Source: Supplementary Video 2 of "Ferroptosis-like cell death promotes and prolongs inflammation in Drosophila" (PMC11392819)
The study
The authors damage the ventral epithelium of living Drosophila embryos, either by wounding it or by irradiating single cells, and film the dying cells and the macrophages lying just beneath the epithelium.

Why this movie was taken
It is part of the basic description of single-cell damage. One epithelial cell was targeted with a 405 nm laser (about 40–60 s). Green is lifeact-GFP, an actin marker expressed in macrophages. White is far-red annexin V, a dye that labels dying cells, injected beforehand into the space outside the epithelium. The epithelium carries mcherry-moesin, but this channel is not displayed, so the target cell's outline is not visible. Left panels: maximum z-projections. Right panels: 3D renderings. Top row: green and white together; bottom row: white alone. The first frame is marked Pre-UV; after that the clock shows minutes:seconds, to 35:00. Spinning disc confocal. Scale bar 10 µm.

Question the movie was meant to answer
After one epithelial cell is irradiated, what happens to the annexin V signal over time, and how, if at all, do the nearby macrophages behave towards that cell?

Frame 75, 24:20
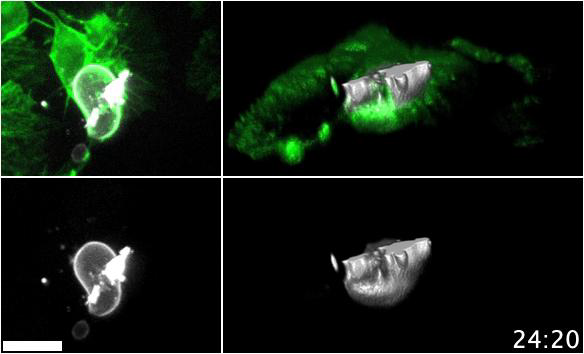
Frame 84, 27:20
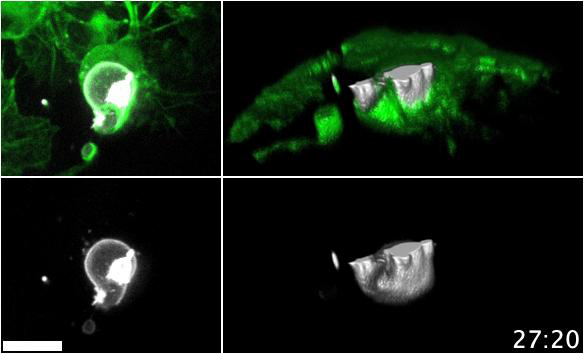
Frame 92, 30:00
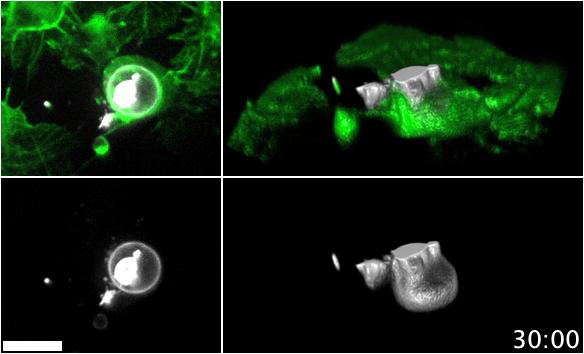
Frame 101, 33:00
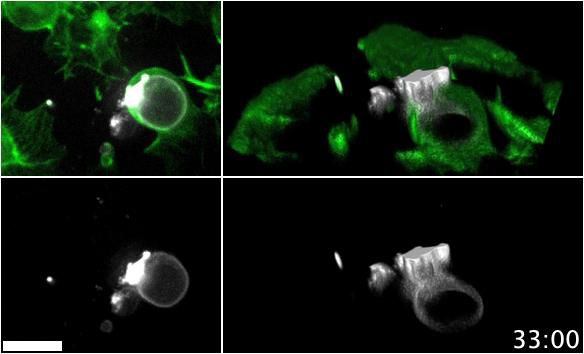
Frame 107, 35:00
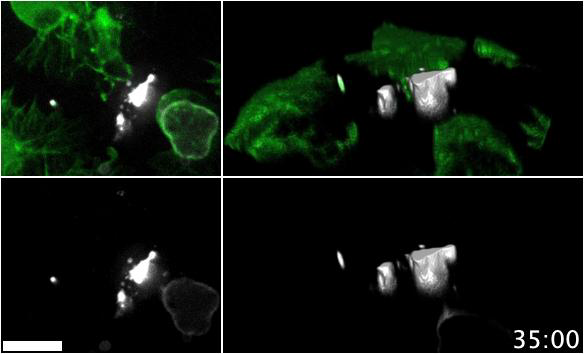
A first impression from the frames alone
The corpse comes free only after the macrophage spreads a lamella on the far side of the seam, suggesting traction rather than wrapping dislodges it. Seen: earlier wraps (about 15:00 and 20:30) rise and fade while the macrophage body lies on its original side. From 23:40 a lamella spreads beyond the seam and the body rounds over the sac. The smaller anchor lets go at 28:20–29:40. Thick actin bundles remain as the lamella draws in at 32:40–33:00, and the sac moves toward that side. Inference: the macrophage may need a new adhesion site opposite the anchors to haul the corpse out, so uptake would combine migration and phagocytosis.

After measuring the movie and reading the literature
Macrophage crosses over, then tears corpse loose
In the one release filmed, the macrophage around a dead cell spreads out and shifts across it minutes before the swollen part of the corpse pulls away from its bright anchor, but the wrap closes over the same minutes, so the film cannot say which of the two frees it, and the tearing itself is already in the paper.

Whether far-side traction frees the corpse cannot be decided from this film. There is one release, and two candidate causes rise together. The share of the sac's surround covered by macrophage actin climbs from 33–64% at frames 58–70 to 97% at frame 76, just as the lamella appears beyond the seam. No file here has the lamella cut or adhesion reduced.

What is seen is an order of events, in 1 of 1 release. The macrophage body lies upper left of the seam while the sac barely moves relative to its anchor. From frame 73 a thin fan spreads on the right and the body shifts over the corpse. About four minutes after the fan appears the sac swings past the anchor at 1.1 µm/min, after subtracting a tissue drift that began long before. It parts from the small anchor at frames 88–91. At frames 98–103 it leaves, cornered and with a drawn-out neck, which favours pulling over passive detachment. An earlier wrap covering 83–100% of the sac at frames 36–48 came and went without release, so cover alone was not enough then, though the sac was younger.

Several details fail. The thick bundles at 32:40–33:00 lie about 60 degrees off the exit direction, across a dark gap, and are probably a neighbour's. A broad far-side lamella was already present at 02:00–05:40, before the sac bulged. Neighbours overlap the right side from about frame 81. The brightest part of the corpse stays, joined by a faint strand at 35:00.

The sequence repeats in 0 of 3 other movies. Video 4 shows one-sided wrapping and no release. In Video 7 the sac is drawn to a point away from its anchor but bursts, so pulling is not sufficient. Video 8 is too crowded. Without macrophages one corpse lacks its core by 120 min but not 60, so slow weakening remains possible.

The paper already reports that rare intact uptake means tearing the corpse from its tether, leaving a scar, with the macrophage moving away. Related papers show lamellar engulfment of UV-killed fly cells and lamellipodium-dependent lifting of bacteria. What remains new is a single instance of body shift and far-side spreading before release. Scoring crossing, cover and outcome across the authors' own corpses would test it.

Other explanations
1. Completion of the wrap frees the sac, migration follows (about 25%, not exclusive). FOR: cover 97% from f76, above-50 cover 92% at f88–90, exactly when the small anchor parts. AGAINST: 83–100% cover at f36–48 gave no release, though the sac was younger; final neck is stretched.
2. Anchor weakening with time (about 25%, not exclusive). FOR: seam shrinks and splits before f80; without macrophages the corpse is round and lacks its bright core at 120 min (n=1 shown). AGAINST: that core is still present at 60 min; here separation is at 29–34 min with visible strain.
3. Far-side lamella is another macrophage's: about 20% for the early fan f73–80; likely for part of the later area and for the bundles. FOR: neighbour at right edge from f70, gap at f101. AGAINST: early fan spreads from the sac with a dark gap to that neighbour.
4. Tissue drift: real but steps survive subtraction; rejected as sole cause.

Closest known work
Nearest: PMC11392819 (source, opened): reports the tearing, the scar and the departing macrophage. Left as new: only the preceding body shift and far-side spreading, in one event.
PMC7262594 (opened, keyword passages): fly macrophages use lamellae to migrate toward and envelop UV-killed epithelial cells; scar/arp3 mutants nibble. Same assay; no tether release in passages read.
PMC3791455 (opened, keyword passages): cultured macrophages free surface-bound E. coli only once a lamellipodium slides under it. Similar principle; different target, scale and mechanism (wedging, not hauling).
PMC3744071 and PMC8585483 (not opened; abstract openings only): integrin in hemocyte migration; target constriction in phagocytosis.

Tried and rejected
Wrap-cover test run on recheck: does not favour traction over wrapping. Seam-line far-side area unreliable early and after f84; sector measure used. Largest-object sac tracking fails after f103. Video 7 segmentation erratic at f98 and f114–130; only visible deformation used. Video 8 crowded. Bundles as the pulling structure rejected. Drift alone rejected. Repeated frames: none.

